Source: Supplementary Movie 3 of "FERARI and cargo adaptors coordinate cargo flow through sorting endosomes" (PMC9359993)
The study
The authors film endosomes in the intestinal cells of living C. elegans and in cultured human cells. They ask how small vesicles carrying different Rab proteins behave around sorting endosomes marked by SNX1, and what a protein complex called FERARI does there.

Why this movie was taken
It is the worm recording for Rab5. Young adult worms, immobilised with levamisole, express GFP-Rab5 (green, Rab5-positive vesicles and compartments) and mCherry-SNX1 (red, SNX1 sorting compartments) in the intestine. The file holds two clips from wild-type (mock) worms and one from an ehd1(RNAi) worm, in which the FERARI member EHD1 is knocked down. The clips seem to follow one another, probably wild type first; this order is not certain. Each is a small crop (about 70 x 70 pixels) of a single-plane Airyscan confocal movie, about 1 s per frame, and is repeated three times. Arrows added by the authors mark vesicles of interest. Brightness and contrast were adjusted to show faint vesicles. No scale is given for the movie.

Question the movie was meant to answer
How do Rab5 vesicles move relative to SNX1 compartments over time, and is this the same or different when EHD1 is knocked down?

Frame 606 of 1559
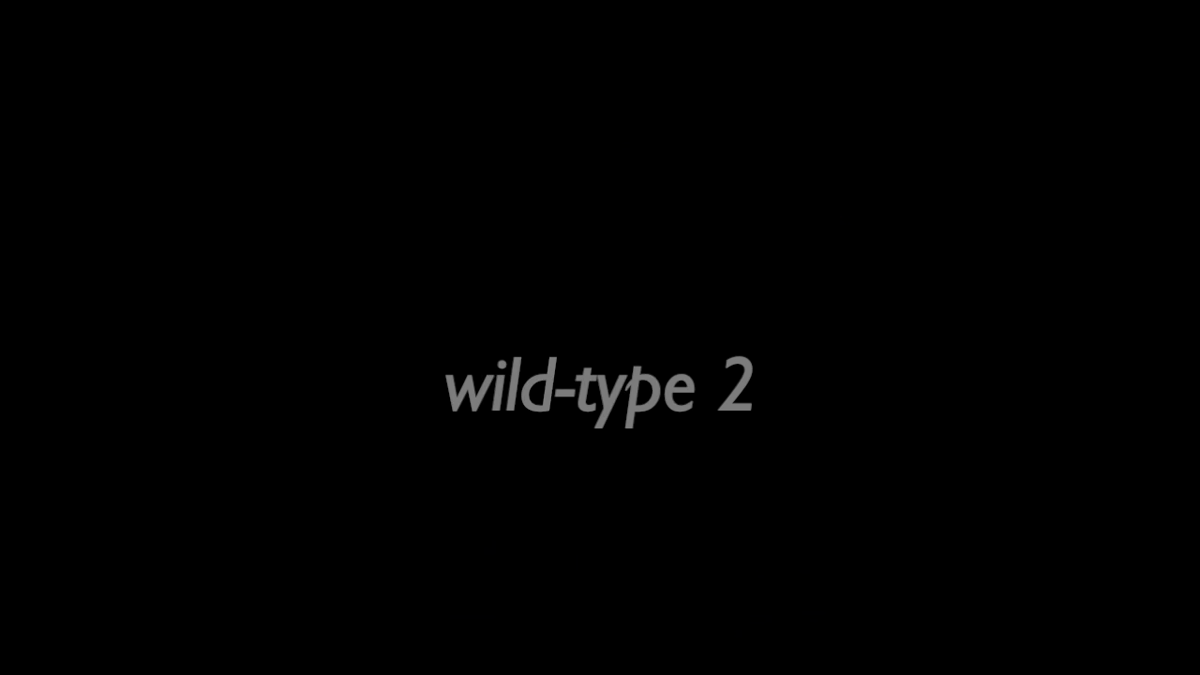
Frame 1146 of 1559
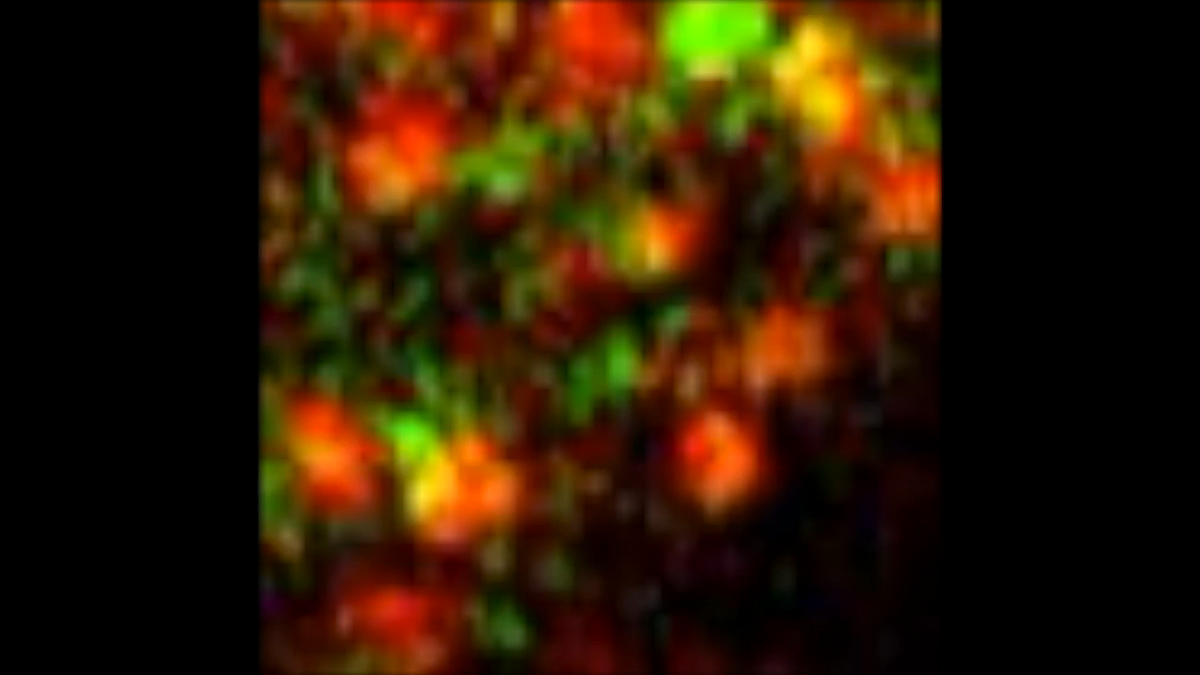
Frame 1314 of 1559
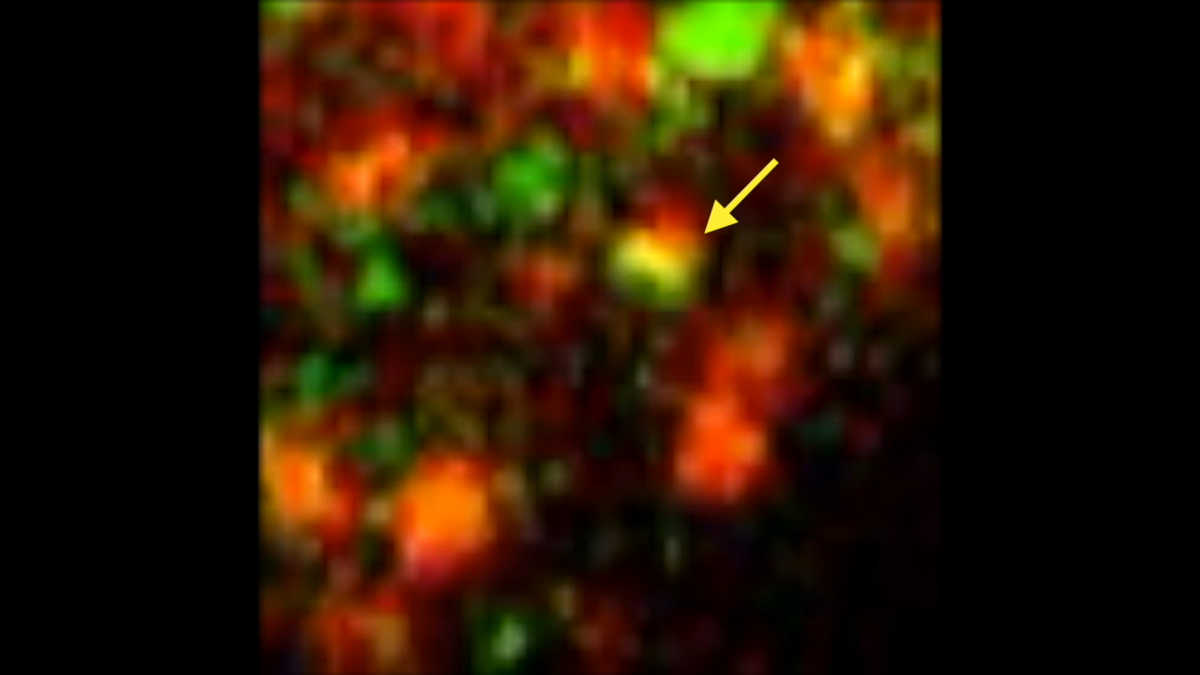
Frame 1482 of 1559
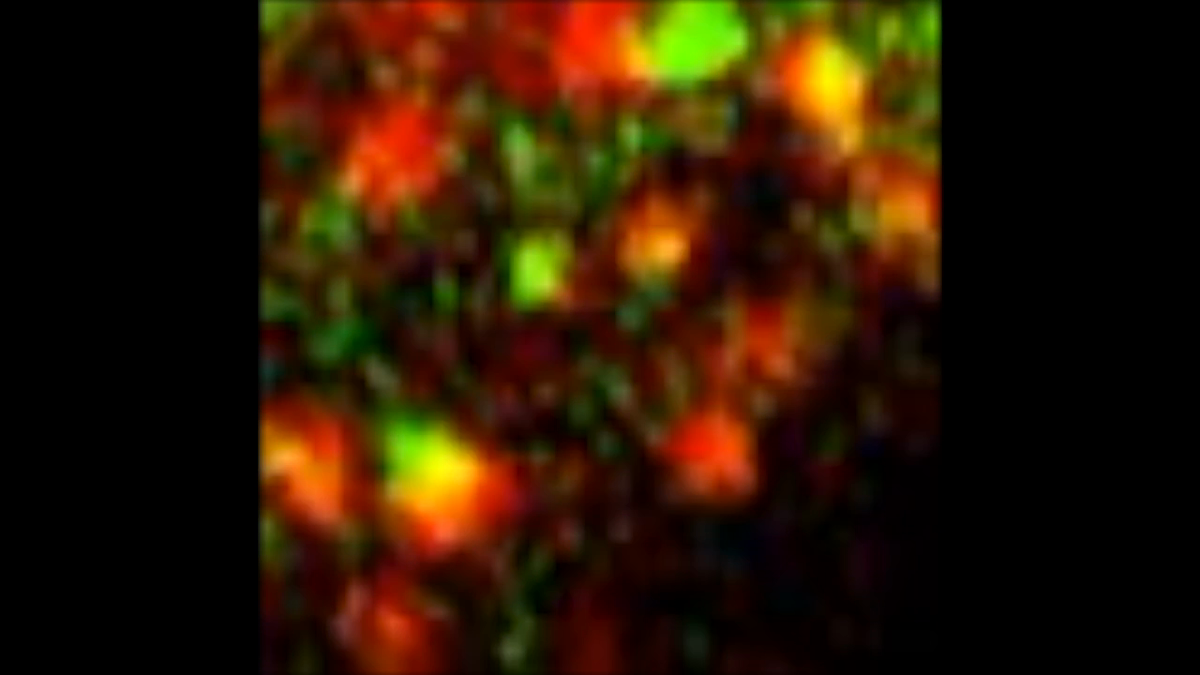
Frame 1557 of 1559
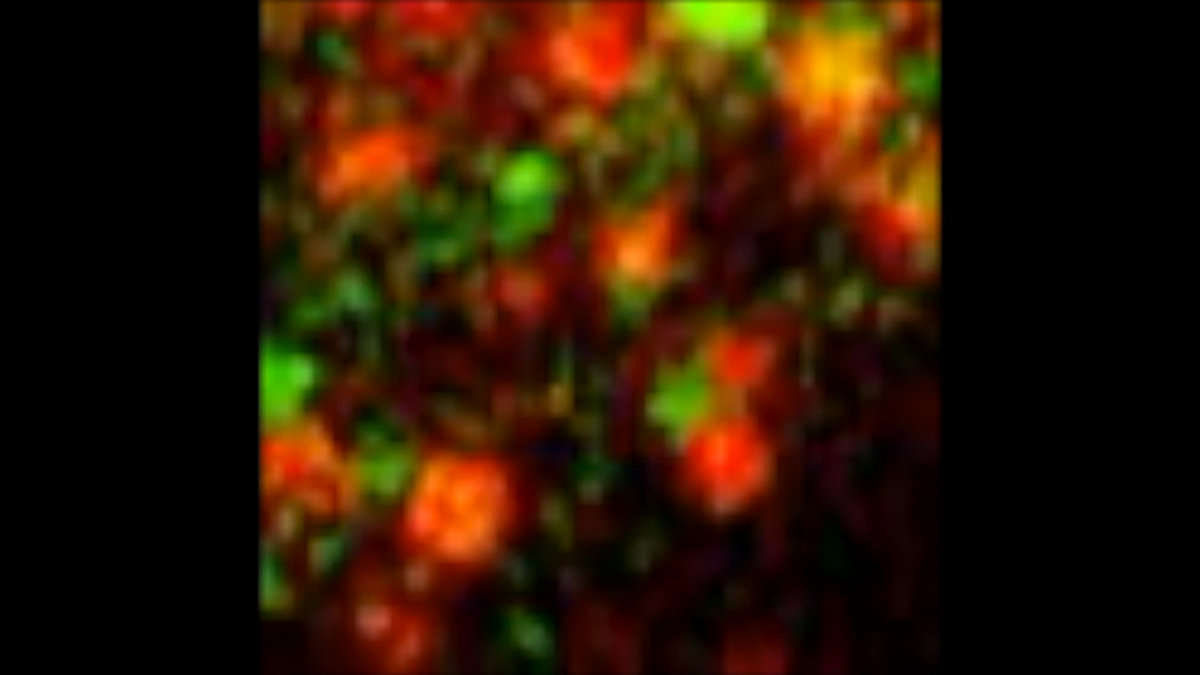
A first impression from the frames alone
The central SNX1 compartment keeps some Rab5 while compact Rab5 spots are separate from it. At 1403 a compact Rab5 spot is free above the compartment while strong overlap remains on it. At 1326 the arrow marks Rab5 on the next SNX1 membrane while the central compartment still has Rab5 on one side. At 1482 a free spot lies beside it and overlap is present. The touches may therefore leave Rab5 behind (partial transfer or vesicle splitting), or the compartment may have its own Rab5 domain that free vesicles pass. Either would change the 3 to 4 s dwell reading, since a deposited or resident domain would be mistaken for a visiting vesicle.

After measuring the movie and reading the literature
One sorting endosome stays Rab5-positive between vesicle visits
In one worm gut recording with EHD1 reduced, a small sorting endosome shows a weak, flickering Rab5 signal even when bright Rab5 vesicles are clearly apart from it, and after the two visits seen the signal is back at its starting level, giving no sign of a lasting deposit.

Not testable here: whether Rab5 molecules move from a vesicle to the compartment. That needs photoactivation, several z planes, raw intensities and faster imaging. The evidence is one compartment and two touches in one ehd1(RNAi) clip.

Within that limit the observation is right. The small central SNX1 compartment carries Rab5 signal while compact Rab5 spots are clearly apart from it. The reader's frames come from different repeats of a roughly 35 s recording and were listed out of order; in order they are 10, 14, 17, 22 and 27 s. A Rab5 spot touches at 14-16 s, a free spot lies above at 17-19 s, a spot touches again at 20-24 s, and a spot then sits on or beside the SNX1 membrane below.

Corrected green signal on the compartment averages 69 before, 123 in touch 1, 106, 101 and 76 in the gap, 117 in touch 2 and 64 afterwards. Background reads 17-30 and two other SNX1 bodies read 37-50. The standing signal is thus real on average but weak: only 12 of 24 non-contact frames are in the top 5% of background positions.

A large lasting deposit is unlikely. Before and after levels agree (p = 0.50), and a step of 20 units, about a fifth of a free spot, would have been found 88% of the time. Smaller deposits are not excluded. Two frames after touch 1 do stay high, which speaks against a purely passive resident signal; nothing similar follows touch 2. Faint spots above the compartment at 16 s mean that a second vesicle may explain those frames.

The dwell reading changes little. All touch frames rise above baseline, the last one weakly. Scoring by overlap alone could stretch 3 s to 5 or 11 s, but the paper followed vesicles by eye, and its ehd1 values already span about 2-25 s. Any such bias would lengthen contacts in ehd1, against the authors' conclusion (inference).

One wild-type compartment behaves alike: 41 before, 69 during and 33 after a visit, with a variable baseline. I therefore make no claim that this is caused by EHD1 loss, nor that SNX1 compartments in general do it; one wild-type SNX1 body stays near zero.

The source already reports partial Rab5/SNX1 overlap, endosomes with both domains and fluorescence loss from docked Rab5 vesicles, and its Fig. 1e shows this moment. What remains is a time course on one host compartment: a scoring caution, not new biology.

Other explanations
(a) About 20%: for the t17-18 excess, a second vesicle. Separate weak peaks already lie above the compartment at t16. Against: Fig. 1e's arrows follow one vesicle, and the centre falls at t17. Identity cannot be proved at 1 frame/s in one plane.
(b) About 8%: brief deposit or splitting that clears within about 3 s. For: t17-18 excess; elongated green body at t16. Against: t19 at +0.6 SD; not repeated after touch 2 (0 of 1; t25-27 mean 62); free spot not lastingly dimmed. So at most 1 of 2 touches.
(c) About 7%: colour crosstalk, bleed-through or out-of-focus GFP as the whole cause. Red 220 gives green about 28-30 in wild-type 1, and two neighbours also read above background. Against: the centre exceeds redder neighbours.
A small lasting deposit (under about 15-20 units) remains possible; bleach correction, contrast stretch and compression limit the test.

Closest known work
Nearest: PMC9359993 (source, opened). Same: partial Rab5/SNX1 overlap, endosomes with both domains, fluorescence loss by docked Rab5 vesicles. Left as new: only the time course of Rab5 on one host compartment across two touches in ehd1(RNAi).
PMC4578947 (opened, searched passages): in worm intestine RAB-5 stays too strongly on membranes when TBC-2 recruitment fails; it recalls that enlarged rme-1 vesicles lack RAB-5. Differs: steady state, and a different, enlarged vesicle class.
PMC8635980: not opened, abstract only; a lead, not a test.
The earlier FERARI paper (source reference 7) was searched by title and not found, so not compared.

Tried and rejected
1. One continuous sequence for frames 1288-1557: rejected, they span loops.
2. Lasting large deposit: not found, 69 vs 64, p = 0.50; power 88% at 20 units but only 38% at 10. My first draft's limit of 10-15 units was too strong.
3. Crosstalk as sole cause: disfavoured with coefficients up to 0.3.
4. Global brightness: frame mean drifts 36 to about 28, no jump at t17-18.
5. Positive control: the disk detects the visible touches; the bottom-left compartment also falls from 103 to 60 when its green neighbour leaves.
6. Wild-type 1 'host' and 'top' tracks merged and included arrows; discarded. Wild-type 1 lower-left body reads -1 to 25 (clean); its lower-middle body reads near 0 until t32, then up to 68, so SNX1 bodies can gain Rab5 signal without an arrowed event.
7. Wild-type 2 baseline is not steady (about 10-88 before the visit).
8. Movies 5, 8, 16: by eye only.

